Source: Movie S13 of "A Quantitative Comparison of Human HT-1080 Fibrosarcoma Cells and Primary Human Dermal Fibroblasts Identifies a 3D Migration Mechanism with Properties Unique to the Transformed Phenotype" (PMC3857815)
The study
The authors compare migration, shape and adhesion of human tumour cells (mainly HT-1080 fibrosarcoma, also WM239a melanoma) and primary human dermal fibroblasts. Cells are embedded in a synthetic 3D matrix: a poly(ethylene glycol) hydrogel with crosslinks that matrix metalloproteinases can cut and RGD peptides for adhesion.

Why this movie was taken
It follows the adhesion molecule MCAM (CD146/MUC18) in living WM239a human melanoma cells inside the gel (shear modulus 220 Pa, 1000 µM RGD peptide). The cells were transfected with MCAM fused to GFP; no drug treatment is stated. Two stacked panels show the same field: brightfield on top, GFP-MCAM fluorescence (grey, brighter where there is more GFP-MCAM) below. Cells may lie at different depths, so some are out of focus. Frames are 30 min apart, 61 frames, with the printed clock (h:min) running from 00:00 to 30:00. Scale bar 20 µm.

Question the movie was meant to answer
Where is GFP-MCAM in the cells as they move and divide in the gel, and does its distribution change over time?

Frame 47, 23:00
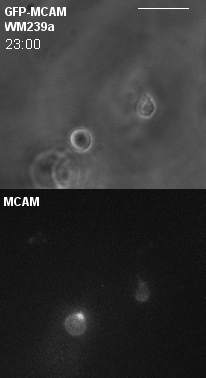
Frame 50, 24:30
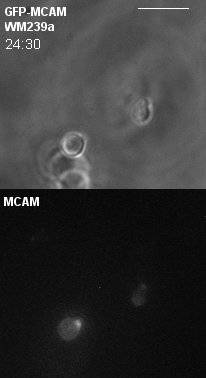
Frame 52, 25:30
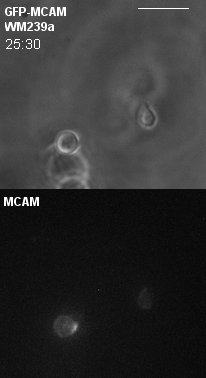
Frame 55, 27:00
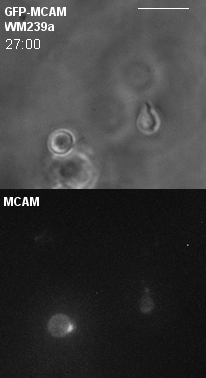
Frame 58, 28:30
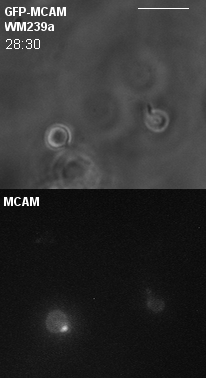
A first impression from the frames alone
Smooth U-turn beside a neighbour while the MCAM focus sweeps about 140° in one rotational sense. Seen: from 22:00 the larger body heads toward the neighbour's outline, runs alongside it, and by 30:00 moves away. Its MCAM focus sweeps round the edge, always in the same sense, by roughly 140° in 8 h (my estimate from the close-ups). The focus starts on the side away from the neighbour and ends facing it. The notes report separate 15-35° re-aimings; together they make one continuous turn. Inference: this could be contact inhibition of locomotion, with a neighbour re-specifying the rear so MCAM gathers on the contact side as the cell leaves. It could also be an intrinsic turning bias, a mesh obstacle, or slow whole-cell rotation. Depth is unknown, so contact is unproven.

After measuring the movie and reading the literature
Melanoma cell's rear marker follows its slow turn
In one rounded melanoma cell in a gel, the bright MCAM-marked rear swung round by about 140° as the cell's path slowly curved past blurred neighbours, and the movie cannot show whether those neighbours touched it or caused the turn.

The larger of two separated GFP-MCAM melanoma bodies does what the first reader described, once, in one cell. The tests that would decide why are missing: no depth data, no isolated WM239a controls, no repeat encounters.

Between 22:00 and 30:00 the bright MCAM focus moves round the cell edge from about +75° to -68°, 143° in all, with 16 of 16 steps clockwise; a second estimator agrees. The focus is unsaturated and 2.6-3.2 times brighter than the body. The display was drift-corrected, and the turn persists relative to debris. The path turns by a similar angle but covers only 12.8 µm, 8.8 µm net, about one cell diameter. 'U-turn' is generous; it is a slow curve.

The focus stays near the rear and follows the direction of travel. Mismatch is 7° at a lag of 0.5-1 h, 14° at no lag and 23° if the focus leads by one frame. With one cell and 30-min frames this is suggestive. It fits a rear carried round by a turning cell better than a rear re-specified first.

Several measurements speak for a neighbour effect. The heading was fairly steady before frame 45, and the clockwise turn began when projected centre distance had fallen to about 13 µm, reaching about 10 µm at frame 49. The focus ends roughly facing the neighbours. Also, at frames 39-41 the focus swung about 60° the other way with almost no change of heading, so focus and path are not rigidly coupled.

Against contact, the neighbour's GFP blur roughly doubled between frames 41 and 50 while the tracked cell stayed sharp, suggesting it was leaving focus as the outlines converged. The rings belong to more than one moving cell. Projected overlap is therefore weak evidence for touching.

Large turns are common in this gel: 3 of 6 HT-1080 cells turned more than 100° (S11, S12 and 1 of 4 tracks in S4). In S4 the track turning 147° was never within about 56 µm of another detected object. These are another line, lack MCAM and include hand-picked examples, so they do not rule out neighbour effects on melanoma cells.

The paper reports MCAM pinned at the rear (Fig 7D; Fig S9) but, in what was read, not this turn; it excluded interacting cells from tracking. Turning before touching is known for keratocytes, and homotypic HT1080 collisions in 2D gave no repulsion.

Verdict: the sweep is real (1 cell). Ordinary turning with a trailing MCAM rear is the simplest reading; contact inhibition is unproven, and cause is untested.

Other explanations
1. Contact inhibition re-specifying the rear (about 0.1). For: 1 of 1 turn starts near the projected outline; the focus ends facing the neighbour. Against: the neighbour's GFP blur widens from sigma 11.6 px (frame 41) to 22 px (frame 50) against about 8 px for the in-focus cell, suggesting it was leaving focus; the focus passes round the side and lags the path. In 2D, homotypic HT1080 collisions gave no repulsion (PMC6589087). Contact itself untested.
2. Influence without contact, through the gel or through gel degraded by neighbours (about 0.2). For: timing of the turn; keratocytes on soft gels turn before touching (PMC6396918). Against: no traction or depth data; in S4 the two tracks that came nearest to others (10 and 12 px) turned least (74° and 18°) and the two that stayed at least 35 px away turned 89° and 147°, but n = 4 and another cell line.
3. Slow whole-cell rotation, mesh obstacle or depth tilt (about 0.1 together). Not excluded: no internal landmark, no z.
4. Drift, saturation or splice artefact (below 0.02). Not supported by checks.

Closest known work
Nearest: PMC3857815 (source, opened passages): same movie, MCAM pinned at the rear. New here: only a measured turn of one cell, with the focus angle and its lag.
PMC6396918 (opened passages): keratocytes turn before touching on soft gels. Differs: 2D, traction measured, no rear marker.
PMC6589087 (opened passages): HT1080 cells repelled by epithelial cells; homotypic HT1080 collisions continue, and melanoma lines did not show the repulsion by epithelial cells. Differs: 2D, mostly heterotypic.
PMC2276041 (opened passages): T cells in 3D matrix with adhesion receptors in the uropod. Differs: cell type; no turn measured in the passages read.
Abstracts only: PMC8595366 (rear of strongly polarised HL60 cells resists reorientation), PMC4552721 and PMC5988567 (neural crest contact inhibition). The original W-RAMP melanoma papers cited by the source were not found in the open searches.

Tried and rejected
Hough-circle fitting of the blurred neighbours scored about 0.4 and jumped between rings; discarded. Small-daughter tracking failed in a check (locked onto the larger body); the a check retrack gives only a rough tail angle, unused. First segmentation merged the bodies at frames 36-38. Neighbour GFP fits after frame 50 are not trusted because of the cell's halo. S12 heading unwrapping through a near-stationary pause is unreliable, though the position reversal is clear. S4 gave 4 usable tracks (turns 147°, 89°, 74°, 18°), too few for statistics. Dropped on re-check: using the frame 39-41 focus swing as neighbour-free turning, because the path did not turn then.

